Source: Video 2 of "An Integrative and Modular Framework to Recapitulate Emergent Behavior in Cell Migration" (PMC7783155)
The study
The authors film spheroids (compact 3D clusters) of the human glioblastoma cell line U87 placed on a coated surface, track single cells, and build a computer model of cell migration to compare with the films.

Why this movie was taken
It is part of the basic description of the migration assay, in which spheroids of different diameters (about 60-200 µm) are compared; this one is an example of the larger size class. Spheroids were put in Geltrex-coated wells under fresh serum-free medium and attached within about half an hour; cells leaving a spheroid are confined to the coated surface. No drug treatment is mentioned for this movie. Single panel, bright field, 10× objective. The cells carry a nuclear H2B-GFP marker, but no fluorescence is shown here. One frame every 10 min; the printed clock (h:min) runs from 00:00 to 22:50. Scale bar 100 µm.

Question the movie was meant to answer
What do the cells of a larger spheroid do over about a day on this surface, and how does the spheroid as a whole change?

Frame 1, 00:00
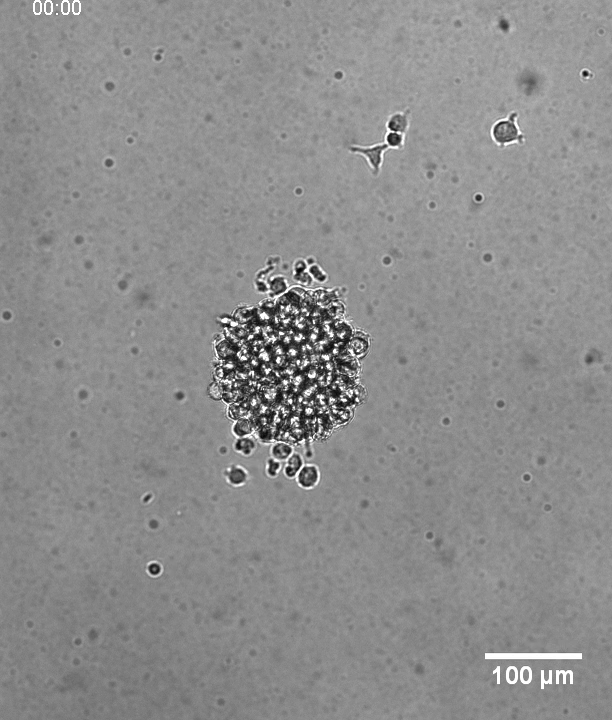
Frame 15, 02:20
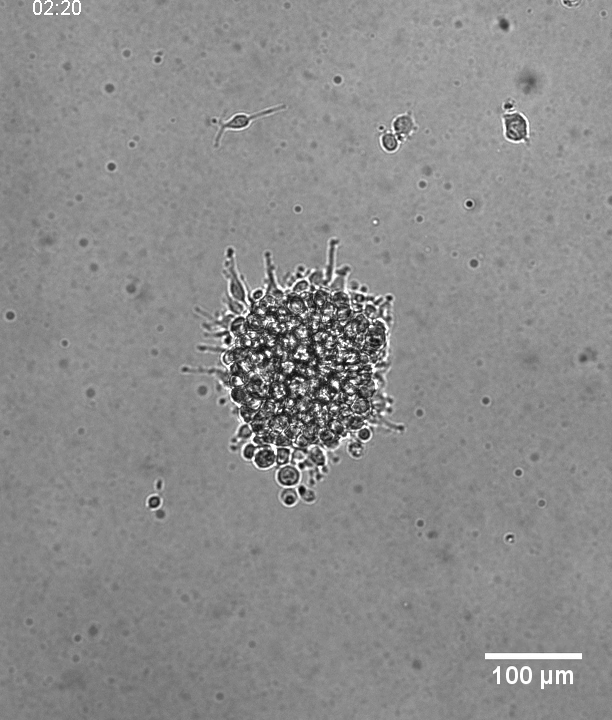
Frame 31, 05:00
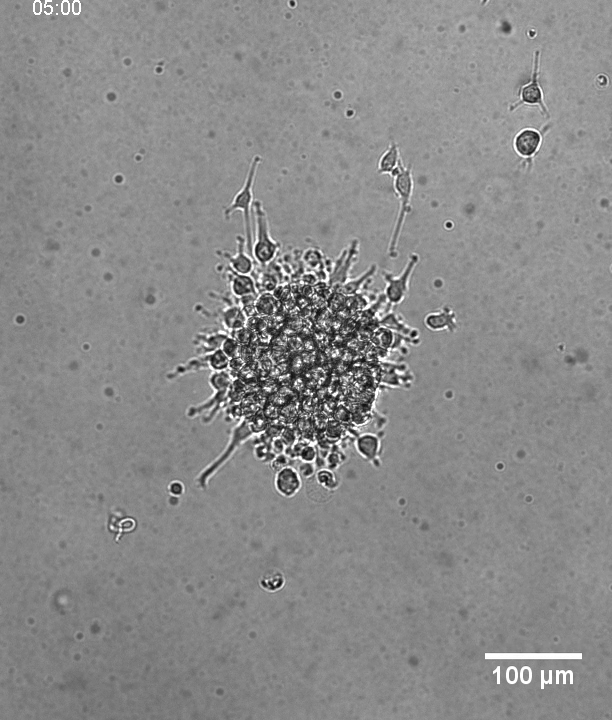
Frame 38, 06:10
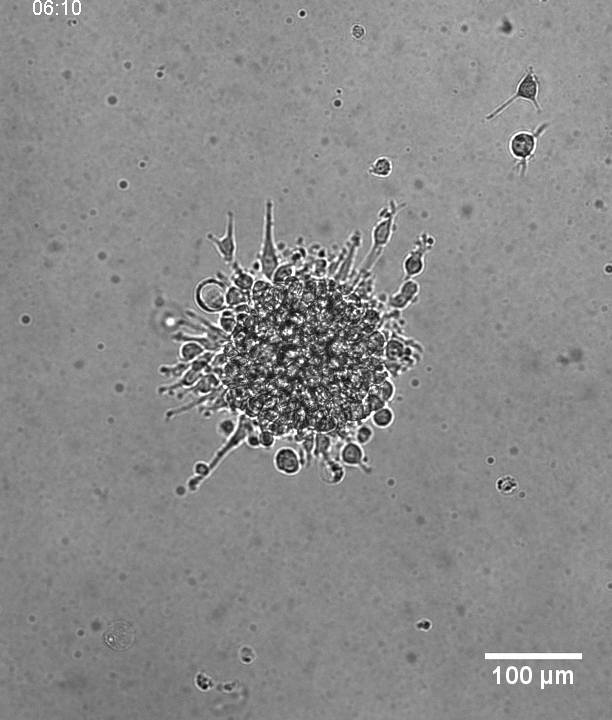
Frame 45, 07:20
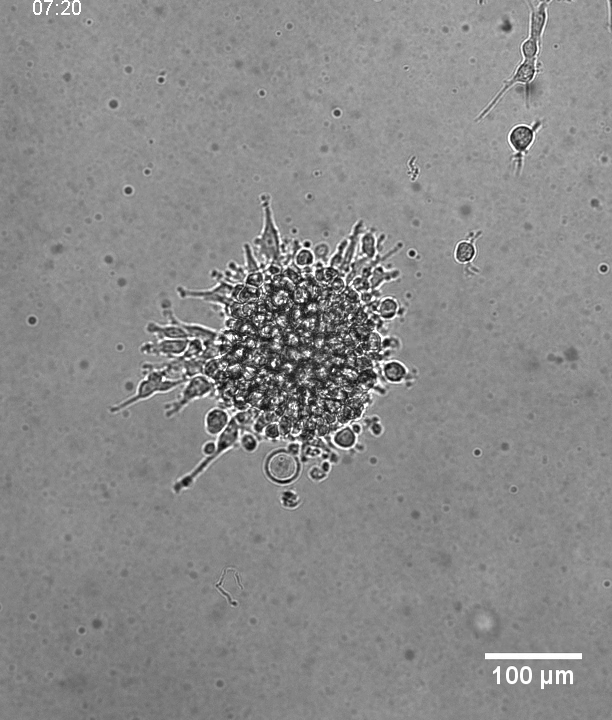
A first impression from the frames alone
The spheroid contracts its supposedly fixed 2D substrate over distances larger than its own diameter, then reaches a plateau. Seen in frames (notes): specks on opposite sides move toward the spheroid, at about 6-7 µm/h until about 07:20, slowing to 1-2 µm/h by 21:20 and nearly stopping. Specks that began 270-310 µm away end 95-105 µm nearer. Rim processes early on reach only 40-50 µm, so the moving coat lies far beyond them. Established: glioma spheroids in collagen contract distant matrix. Inference: the assay treats the coat as a static floor, so tracks in lab coordinates understate outward migration and create apparent attraction. The smaller companion spheroid moved specks only about 1 µm/h, which hints that pull scales with size. No rebound was noted when leaders lost their grip late on, so the contraction may be plastic or held by the core.

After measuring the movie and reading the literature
Tumour clusters reel in their supporting gel
In four of four films, a cluster of brain-tumour cells sitting on a soft gel is surrounded by gel specks that move in toward it, in the large clusters from more than 300 µm away and for about half a day before slowing, so the floor on which cell migration is measured is itself moving.

What could not be tested comes first. No film has an inhibitor, cell lysis, inert bead or cell-free gel, so the cause of what follows is inferred.

The film was made to show that cells of a large U87 spheroid mostly stay clustered on Geltrex. Its background shows that the surface itself is hauled in. I tracked the dark specks in the coat through all 138 frames. In the first hours 8 of 8 sectors move inward in every ring from 130 to 400 µm. Speed is greatest just outside the cells, 7-8 µm/h at 175-205 µm, falling to 1.2-1.4 µm/h at 385 µm. It holds for about seven hours and then declines to 0.3-0.8 µm/h. Specks starting at 270-310 µm moved inward in 20 of 20 cases, by a median 54 µm; the first reader's 95-105 µm describes only the fastest.

The three other films show the same early movement, so four of four. The two small spheroids draw gel at about 2 and 3 µm/h, the two large at 5-6; this is too few to establish a size law, and within each pair size does not predict speed. In Video 1 the movement fades after seven hours. Drift cancels in the sector average, and a magnification change would not peak near the rim. Sharp specks outrun blurred ones in three of three films tested, consistent with a gel sheared above a fixed floor. The well received 400 µl of Geltrex, perhaps a millimetre deep by my estimate. Traction by cells is the likely motor; surface tension may contribute early, as reported in collagen.

Two parts of the interpretation must be narrowed. Plastic set is untested: no sustained rebound is seen, but the cells never let go together. And gel motion did not produce the paper's re-clustering example: the one cell tested came back 139 µm, of which the gel carried about 18.

The paper measures in image coordinates, draws the floor as a line and states that mechanical properties of the environment were not considered. Its mean invasion speed for large spheroids, about 3 µm/h, is lower than the early gel speed near the rim, but the two are not like for like. Whether averaged invasion is materially biased needs nuclear tracks relative to nearby specks, which these films lack.

The biology is known. U87 spheroids contract collagen, cells on thick Matrigel move with their matrix, and breast spheroids draw in basement-membrane extract. My searches found no report for glioma spheroids on top of Geltrex. What remains is a new case of a known kind, useful as a warning for this assay.

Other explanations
1. Medium flow or loose particles (about 2%). Against: convergence on the spheroid in each of 4 films, smooth motion for hours, depth-dependent speed; loose debris behaves differently.

2. Stage drift, focus or magnification change (about 2%). Against: drift cancels in sector averages; speed peaks near the rim instead of growing with radius; a dust smudge stays still. It does add bin-to-bin wobble of 1 µm/h or more, which limits any test of recoil.

3. Gel shrinking or settling by itself (about 3%). Against: centred on the spheroid and slower around the two small ones. For: no cell-free field was filmed, so it is not directly excluded.

4. Surface tension (elastocapillary pull) rather than cell traction as the main early driver (about 5%, larger as a contributor). In collagen the far matrix contracts before migration (PMC11069407). Here inward motion is present in the first hour, before long rim processes, which favours a contribution; the later rise in speed as the rim spreads favours traction. Not separable here.

5. Apparent slowing because surface specks are lost to view. Against: decline in both rings and all four films, at different times. Not fully excluded, since blurred specks move more slowly and more tracks appear late.

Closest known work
Nearest: PMC7192581 (opened): U87 and A172 spheroids embedded in collagen pull marked matrix inward over long range, measured by PIV. Same cell line and phenomenon. Differs: 3D collagen, spheroids of 7,500 cells, and U87 contractility still rising at 12 h, whereas here gel speed is already declining (a displacement rate is not force, so no contradiction).

PMC6834294 (opened): cells on a thick Matrigel layer co-move with tracked ECM features; elastoplastic creep. Same class of gel and on-top geometry; not glioma spheroids.

PMC11069407 (opened): glioblastoma spheroids contract far collagen before migration; embedded.

PMC13768457 (opened): matrix landmarks move inward around MDA-MB-231 spheroids in basement-membrane extract, beyond 500 µm; embedded, other cell.

PMC4607978 (abstract only): Puliafito, chemotactic aggregation, cited by the source.

Left as new: only the case of U87 spheroids on top of Geltrex, with a speed map, and the fact that this migration assay's floor moves.

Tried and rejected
Gel flow as main cause of the authors' re-clustering example: rejected, about 18 of 139 µm (cell positions by eye; a surface layer 1.3 times faster gives about 23 µm; the local gel estimate wobbles and was once outward, +0.68 µm/h, at frame 100).

Gel recoil when the lower-left leader detaches in the main movie: inner-ring speeds alternate between -7.4 and +0.1 µm/h in adjacent 40-min bins, no sustained outward movement. Weak test, since drift noise is comparable in one sector.

Outward-moving contraction front: peak shifts from about 145-205 to about 235 µm by 8-11 h; inner specks too sparse to claim it.

First reader's 1 µm/h for the small spheroid: true only at about 200-280 µm; nearer it is 2 µm/h.

